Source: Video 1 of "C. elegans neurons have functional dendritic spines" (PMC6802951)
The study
The authors use super-resolution microscopy, electron microscopy, live imaging and genetics to examine the small spine-like protrusions on the dendrites of GABAergic motor neurons in C. elegans, and ask how far they resemble the dendritic spines of mammalian neurons.

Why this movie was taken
It is part of the description of protrusion shape in living worms. It is a close view of a DD motor neuron dendrite in the ventral nerve cord of an immobilised, otherwise wild-type L4 larva. DD neurons express LifeAct::GFP, which marks actin filaments. The paper calls the protrusion a spine and the process it rises from the dendritic shaft. There is one panel, in false colour (rainbow lookup table): warm colours are brighter LifeAct::GFP signal, cold colours dimmer. The methods for actin imaging give a spinning disk microscope, z-stacks with 0.5 µm steps and one stack every 3 min; it is not stated separately that this movie used that interval. No clock or scale bar is visible in the frames supplied.

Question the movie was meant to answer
Does the shape of a single spine stay the same or change over the recording, and if it changes, how?

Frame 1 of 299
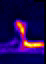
The spine stands up from the DD dendrite with most of its actin in its upper half. LifeAct::GFP is strong in a slightly broadened, tilted head and weaker along the narrow neck down to the shaft, so it looks closer to a thin or modestly headed spine than a stubby one. LifeAct marks filaments rather than membrane, so the true outline may extend further.

By L4, DD neurons have remodelled. Their ventral processes are dendritic, receiving acetylcholine from cholinergic motor neurons, and they release GABA onto dorsal muscle, which helps relax one side of the body as the other contracts. In mammalian spines, branched actin supports the head, and polymerization balanced against disassembly and contraction sets its shape. Whether this worm spine is similarly plastic is what the recording tests.

The actin along the dendrite is uneven. A dense stretch joins the spine base and runs off on one side only, while a much dimmer band passes below the base and continues on both sides, underneath the dense stretch. In other work, F-actin in DD dendrites is concentrated in spines and the shaft is mostly microtubules (PMC8827443), so a stretch as bright as the spine is unusual. It could be a local filament store or a second process alongside the dim one. A faint bump on the other side may be a small protrusion, or a faint strand lying above the band.

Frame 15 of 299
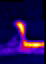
The spine keeps its overall form while filamentous actin shifts within it. The LifeAct::GFP peak, which sat low in the head near the neck, now lies nearer the tip, and the head looks slightly more compact and rounded. Height and neck position barely change, so this is redistribution rather than growth or retraction. Filament assembly near the tip with loss lower down is the likely explanation, as in mammalian spine heads, where actin turns over within minutes. A slight tilt or focus change could also contribute.

At the spine base, the shaft's actin peak has weakened and the strongest signal now lies farther along the dense stretch. It is tempting to link this to the brighter head, but nothing is seen passing through the neck, and separate local turnover would look the same. The faint neighbouring bump has become broader and more diffuse, too dim to call a growing protrusion. One such difference hints at a dynamic actin core, but does not yet show repeated remodelling.

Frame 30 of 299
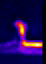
The actin in the spine head has shifted back toward the neck, so the earlier enrichment near the tip was temporary and not the start of steady growth. The LifeAct::GFP peak now lies in the lower head as a short upright core. The tip has dimmed but still reaches about the same height, leaning to one side like a small hook. Local disassembly at the tip, with filaments persisting or assembling lower down, probably explains this. Because the tip dimmed without shortening, this looks like reorganization rather than retraction, although a small tilt or focus change could also dim it.

The neck stays narrow and anchored at the same place. In the shaft, the peak of the dense stretch lies slightly farther from the spine, while the weaker signal beneath the spine base has faded; no transfer between shaft and head is visible. The faint neighbouring bump has flattened, which weakens the case for a second protrusion. So far, the head changes more than the neck.

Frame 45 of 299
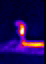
The spine is concentrating its filamentous actin in the lower head, continuing the shift seen last time. The LifeAct::GFP core just above the neck has become shorter and clearly brighter, while the hooked tip has dimmed again, so the actin-rich part of the head looks straighter and more compact. The faint tip still reaches about the same height, so the spine has not clearly retracted. Net assembly or bundling of filaments low in the head, with disassembly at the tip, is the probable cause; contraction of the existing network could also pack the core more tightly.

The dense stretch of the shaft dims as the head core brightens, so uniform bleaching cannot explain both, though a slight focus change could. Competition for a shared actin monomer pool is possible, but the neck shows no moving signal and stays narrow and fixed. The weak signal below the spine base spreads slightly, too little to read as a new protrusion.

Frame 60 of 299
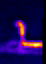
The spine has spread its filamentous actin back out toward the tip, undoing the compaction seen last time. The intense LifeAct::GFP core low in the head has dimmed while the tip has brightened, so the head now carries a slender, fairly even actin rod that bends over into the hook. Height is about the same, so the spine is reshaping its actin rather than elongating. Renewed assembly at the tip with loss or unbundling lower down would explain this; filaments sliding or the network relaxing after contraction could look similar. Opposite changes within one head argue against bleaching, though a tilt could contribute.

The tip has now gained, lost and regained actin, which makes reversible remodelling more convincing. The neck remains narrow and anchored. The shaft's dense stretch brightens modestly at its peak as the head core dims, the reverse of the last interval, but no signal visibly passes between them. The faint neighbouring bump stays diffuse.

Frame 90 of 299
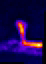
The spine head is changing from a hook into a straighter, slightly top-widened form, with no clear change in height. Its actin core first brightened in mid-head while the tip still curled over. The core then dimmed, leaving a leaning rod, and faint LifeAct::GFP now forms a shoulder on the side opposite the old hook. Probably filaments on the hook side were lost while a sparse network assembled on the other side, as branched actin does in mammalian spine heads. Because the rod also leans, a pivot or small tilt of the spine could account for part of this.

The spine now holds about a quarter less LifeAct::GFP than at the start, so reshaping goes with some net loss; bleaching could contribute, because the dim band below also fades. The neck stays narrow. The core grades into it more smoothly, mainly because the core and upper neck have dimmed, while mid-neck signal is only slightly higher; filaments extending into the neck are possible but not shown. In the shaft, the actin peak lies farther from the spine while the stretch near its base dims. The faint neighbouring bump shifts without growing out.

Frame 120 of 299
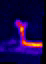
The spine head is splitting its actin into two unequal lobes, so a simple rod has become a forked, Y-like head. The core first straightened and dimmed at the tip. Then a shallow notch opened in the top, separating a brighter lobe on the old hook side, which reaches slightly higher, from the faint shoulder, now a dim lobe of its own. A pivot alone would not open a notch, so local assembly at two sites, with loss between them, is more likely; in mammalian spines, branched actin can push out such transient lobes. A focus change could exaggerate the gap. The hook side has regained the filaments it lost over the last views, so that loss was brief.

The brightest actin has shrunk to a spot just below the fork, while the neck signal strengthens down to the base. In the shaft, the distant peak dims and actin near the base brightens. This fits filaments linking shaft and spine, but shows no transport between them.

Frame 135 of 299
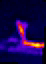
The spine is reshaping its forked head into a single slanted wedge. The higher lobe on the old hook side has dimmed and drawn back a little, the notch is shallower, and the compact bright spot below the fork has stretched into a slanted core reaching into that lobe. The opposite lobe keeps its signal as a dim flank, and the spine is back near its usual height. Filaments probably disassembled at the top of the favoured lobe while others assembled or aligned along the rod below it; a slight tilt could also blur the notch. The open fork was therefore brief as an outline, but the second actin site on the opposite side has not been lost.

Actin in the lower neck and at its junction with the shaft has dimmed, so the continuous filament signal seen last time was also temporary. The shaft's peak becomes brighter and more compact, arguing against uniform bleaching, but no transfer is visible. The faint neighbouring bump brightens and broadens along the shaft without rising, so it still does not qualify as a growing spine.

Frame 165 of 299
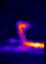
The spine is rebuilding its head from a slanted wedge into a broader, top-heavy form, with filamentous actin now bending across the top. The LifeAct::GFP core first straightened between two dim flanks. Its lower part then dimmed as a bright arm filled the flank opposite the old hook, about doubling the signal there and making a lopsided, mushroom-like head. Because the pointed tip on the hook side flattened as the head widened, this looks like lateral reshaping rather than elongation. Branched-actin assembly beneath that side of the head, with loss lower in the core, is a probable cause; bending filaments or a tilt could contribute.

Neck actin strengthened near the base, then dimmed again, while the neck stayed narrow and anchored. The shaft peak has recovered to about its early brightness, although the dense stretch as a whole is still dimmer than at the start, and a patch gains actin below the spine base. This could reflect local assembly or a focus change; no transfer is visible. The faint neighbouring bump condenses into a spot without rising, so it still is not clearly a growing spine.

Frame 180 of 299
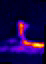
The spine has withdrawn actin from the side arm of its mushroom-like head, returning to a slender upright rod. The LifeAct::GFP arm that bent across the top is now only a dim flank, while the rod on the old hook side persists, brightest near the tip and reaching slightly lower toward the neck. Height barely changes, so the head narrowed without the spine retracting. Probably the arm's branched filaments disassembled while a more stable bundle remained; the arm swinging back into line or tilting out of focus could look similar. The faint flank suggests the head membrane may still be wider than its bright actin core.

Neck actin dims again, leaving the core less continuous with the shaft. In the shaft, the main peak weakens and the stretch between it and the spine base dims, leaving a separate actin spot at the base. The dim band alongside brightens slightly, so bleaching alone cannot explain this, though focus could contribute. The neighbouring bump spreads back into a diffuse patch, again without outgrowth.

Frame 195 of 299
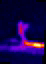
The spine is losing filamentous actin from the upright rod while keeping its small side lobe, so its head is forked again. LifeAct::GFP drops by about a third along the whole rod, most strongly near the tip, leaving a weaker core lower in the head. The lobe opposite the old hook holds nearly the same signal and stands out as a short arm because the rod beside it has faded. The rod I called a more stable bundle is therefore also labile. Net disassembly in the rod, with filaments retained in the arm, is the likely cause. The rod's bright top is slightly lower, but a faint tip persists, so dimming is clearer than retraction. Some signal has stayed at this flank since the shoulder first appeared, which hints at a favoured actin site.

The neck keeps a thin, continuous but weaker actin signal down to the shaft, while the separate spot below the base fades. The shaft peak brightens and becomes more compact, so bleaching alone cannot explain the spine's loss, though a focus shift could contribute. No transfer is visible. The neighbouring bump dims without outgrowth.

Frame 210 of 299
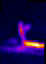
The spine keeps its forked head and shifts the balance of actin toward the side arm, so this fork outlasts the earlier one, which had merged by the next view. The arm reaches slightly farther from the main rod, gains LifeAct::GFP and gathers a small spot near its end, deepening the notch. In the rod, total signal falls again: the upper part dims, while the actin peak becomes more compact and a little brighter and the lower end fills in toward the neck. The tip stays at about the same height, so the rod is not clearly retracting. Probably filaments assemble in the arm while the upper rod disassembles, a sign of separate turnover in the two branches; an arm swinging outward or a slight tilt could look similar.

The neck remains narrow and anchored. The shaft's dense stretch brightens toward the spine base, and actin gathers below the base as the band beyond it dims. This fits local assembly or redistribution within the shaft, but no transfer into the spine is visible. The neighbouring bump becomes more diffuse, again without outgrowth.

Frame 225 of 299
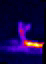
The spine keeps its fork while the main rod continues to lose filamentous actin, so the two branches are becoming more equal. LifeAct::GFP fades along the rod's upper half and its peak shrinks to a small spot slightly nearer the neck, yet the faint tip stays at the same height. The side arm holds its signal, spread a little farther along its length. Net disassembly in the rod while filaments persist in the arm is the likely cause, and supports separate turnover in the two branches; a small focus change could dim the rod but would have to spare the arm.

The neck stays narrow and anchored. In the shaft, a second actin peak appears close to the spine base beside the more distant one, extending the earlier brightening toward the base, while the patch beneath the base disperses. Local assembly or filament movement within the shaft could explain this, but the rod gains no actin from it. The neighbouring bump shows no outgrowth.

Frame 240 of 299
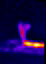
The spine is spreading out the actin in its main rod and partly closing its fork, with almost no change in total signal, so the rod's long decline has paused rather than reversed. LifeAct::GFP in the rod goes from a small spot to a longer but dimmer slanted core that reaches toward the neck. Faint signal also fills part of the notch, joining the side arm to the rod in a broader, wedge-like head, while the arm itself stays about as bright. Filaments redistributing or unbundling along the rod, with sparse branched filaments between the lobes, are a probable cause; the arm folding inward or a slight tilt could also narrow the gap. The extreme tip dims, but overall height is nearly unchanged, so shape is again changing more than length.

The neck stays narrow and anchored. In the shaft, the actin peak nearest the spine weakens while the farther one persists. The spine gains almost nothing as that peak fades, so there is no sign of transfer. The neighbouring bump becomes patchier without outgrowth.

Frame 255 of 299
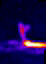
The spine is concentrating filamentous actin in the middle of its main rod while the side arm loses it. LifeAct::GFP in the rod gathers into a brighter, shorter core, fading at its lower end, and the arm dims by about a quarter. The notch partly reopens, so the wedge-like filling of the last view was brief. The rod's total signal hardly changes, so bundling or packing of filaments already there is more likely than a large net assembly; filament loss in the arm again points to separate turnover in the two branches, and a small tilt could add to it. Height is still nearly constant.

The largest gain is in the shaft, where the dense stretch brightens strongly, most of all close to the spine base, reversing the earlier fading there. This could be a burst of local assembly or filaments moving toward the base, though a shift in position or focus could exaggerate it. Signal at the neck–shaft junction rises slightly, but the lower rod does not, so entry of actin into the spine is not shown. The neighbouring bump condenses into a band along the shaft, without outgrowth.

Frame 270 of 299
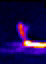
The spine is rebuilding filamentous actin along its main rod while the side arm shrinks, so the fork is giving way to a single leaning rod. LifeAct::GFP has brightened and lengthened from a mid-rod core toward both the tip and the neck, and the arm is now a dim flank drawn closer to the rod. The top stays at about the same height, so the rod is refilling an existing shape rather than elongating. Net assembly or bundling in the rod with disassembly in the arm is the probable cause; the arm folding against the rod, or a small tilt, could look similar.

The shaft's dense stretch brightens further, up to the spine base, and the upper neck gains signal too. Shaft, neck and rod rising together fits a shared supply of actin or a common assembly signal, but no transfer is visible. Better focus could brighten all three, though the arm dims. The neighbouring bump fades into a diffuse band, again without outgrowth.

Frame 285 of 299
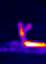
The spine has pushed its side arm out again, turning the single leaning rod back into a wide Y. The arm was only a dim flank; it now reaches farther outward and slightly higher, carries a bright LifeAct::GFP spot near its end, and stays joined to the rod by fainter signal. My reading that the fork was giving way to one rod therefore described only a brief phase. Renewed filament assembly in the arm is the probable cause, and its return on the same side strengthens the case for a favoured site there. An arm swinging away from the rod could look similar, but would not easily explain its brightening.

The rod's actin contracts into a slightly brighter core nearer the neck as its upper part dims, yet its faint tip keeps its height. The neck stays anchored. The shaft's dense stretch dims, mostly away from the spine, so a general rise in brightness cannot explain the arm; no transfer into it is visible.

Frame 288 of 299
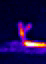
The spine shows no visible change: it keeps its wide Y, with the LifeAct::GFP core low in the main rod, the spot near the end of the side arm, the narrow neck and the dense shaft stretch all as before. The background grain is the same too, because each recorded image is held on screen for about 15 frames. This view repeats the last time point and cannot be taken as evidence that the actin has paused or that the fork has stabilized.

Over the recording, this spine has repeatedly changed its head shape, between hook, rod, wedge and fork, while its height and neck position stayed nearly constant. Its actin content changed as well: LifeAct::GFP fell to about half its starting level, then recovered to a little over 60%. Bleaching may explain part of the fall but not the recovery. That pattern fits local filament turnover inside a persisting protrusion, as in mammalian spine heads, although LifeAct alone cannot show how closely the membrane follows. Whether the renewed side arm lasts longer than earlier ones remains open.

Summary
The DD motor neuron keeps a narrow-necked, actin-containing spine on its dendrite while repeatedly rearranging the filaments in its head. Times are movie frames, because no clock is shown. The file holds 20 recorded images, each shown for about 15 frames; if the 3 min interval of the companion LifeAct movie applies here, they span about 57 min.

At frame 1 the head was tilted and modestly broadened. Its LifeAct::GFP peak moved toward the tip (15), back toward the neck (30–45), then spread into a hooked rod (60). A shoulder opposite the hook became a shallow fork (90–120), then a wedge (135) and a lopsided, mushroom-like head (165). The head narrowed to a rod with a dim flank (180), forked again (195–225), partly filled in (240), leaned as one rod (270), and ended as a wide Y (285–288).

Height and neck position barely changed, but total spine LifeAct::GFP did: about three quarters of its starting level at 90, half at 195, a little under half at 225–255, and just over 60% at the end. The dim band nearby lost only about a fifth, so bleaching or focus may explain part of the fall. Local assembly, disassembly and bundling probably drive the reshaping, as in mammalian spine heads, where one actin pool turns over in under a minute and another in about 17 min (PMC4122166). Shaft actin also fluctuated and was strongest at 255–285, but no transfer into the spine was visible.

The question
The spine's shape changes, and the movie shows this clearly for its actin-filled outline. The head passes between hook (60), fork (120), mushroom-like form (165), rod (180), wedge (240) and wide Y (285–288), often from one recorded image to the next. There is no steady growth or retraction. The change lies mainly in head width, branching, and actin distribution and amount; the neck stays narrow and anchored. Tilt or focus may contribute, but opposite changes in two lobes make them poor sole explanations. A persisting spine agrees with other work, in which mature DD spines were stable over 1–2 h of recording (PMC8827443).

The answer is partial for membrane shape, because LifeAct marks filaments, and the authors describe only modest changes with cytosolic mCherry. It is also partial for rate, because the interval is uncertain and change between images is unseen. One spine cannot show how typical this is, although other DD spines in the companion LifeAct movie also brighten and dim.

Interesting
1. The side arm stays on one side. Some signal remains there in every image from 90 on, with brighter phases at 165, 210–240 and 285. This could mark a favoured assembly site, perhaps facing a presynaptic partner; in mammalian spines, polymerization occurs at discrete foci (PMC7889935). I am fairly sure of the persistence, but the cause is a guess. Imaging LifeAct with a membrane marker, an Arp2/3 reporter and a presynaptic marker would test it.

2. The dense actin stretch ends at the spine base and runs on one side only, while a dimmer band continues beneath it on both sides (1, 60, 120, 180). It might be a local actin domain of the shaft, or a second process lying alongside. The asymmetry is clear, its origin uncertain, and it is unusual because F-actin in DD dendrites is otherwise concentrated in spines (PMC8827443). Single-neuron labelling, a tubulin or membrane marker, and super-resolution imaging would separate these.

3. The rod and arm change in opposite directions (210, 270, 285), suggesting separate turnover or competition for actin. My confidence is moderate, because small tilts matter at this resolution. Faster volumetric imaging with a membrane reference, and photobleaching or photoactivating actin in one branch, would test this.

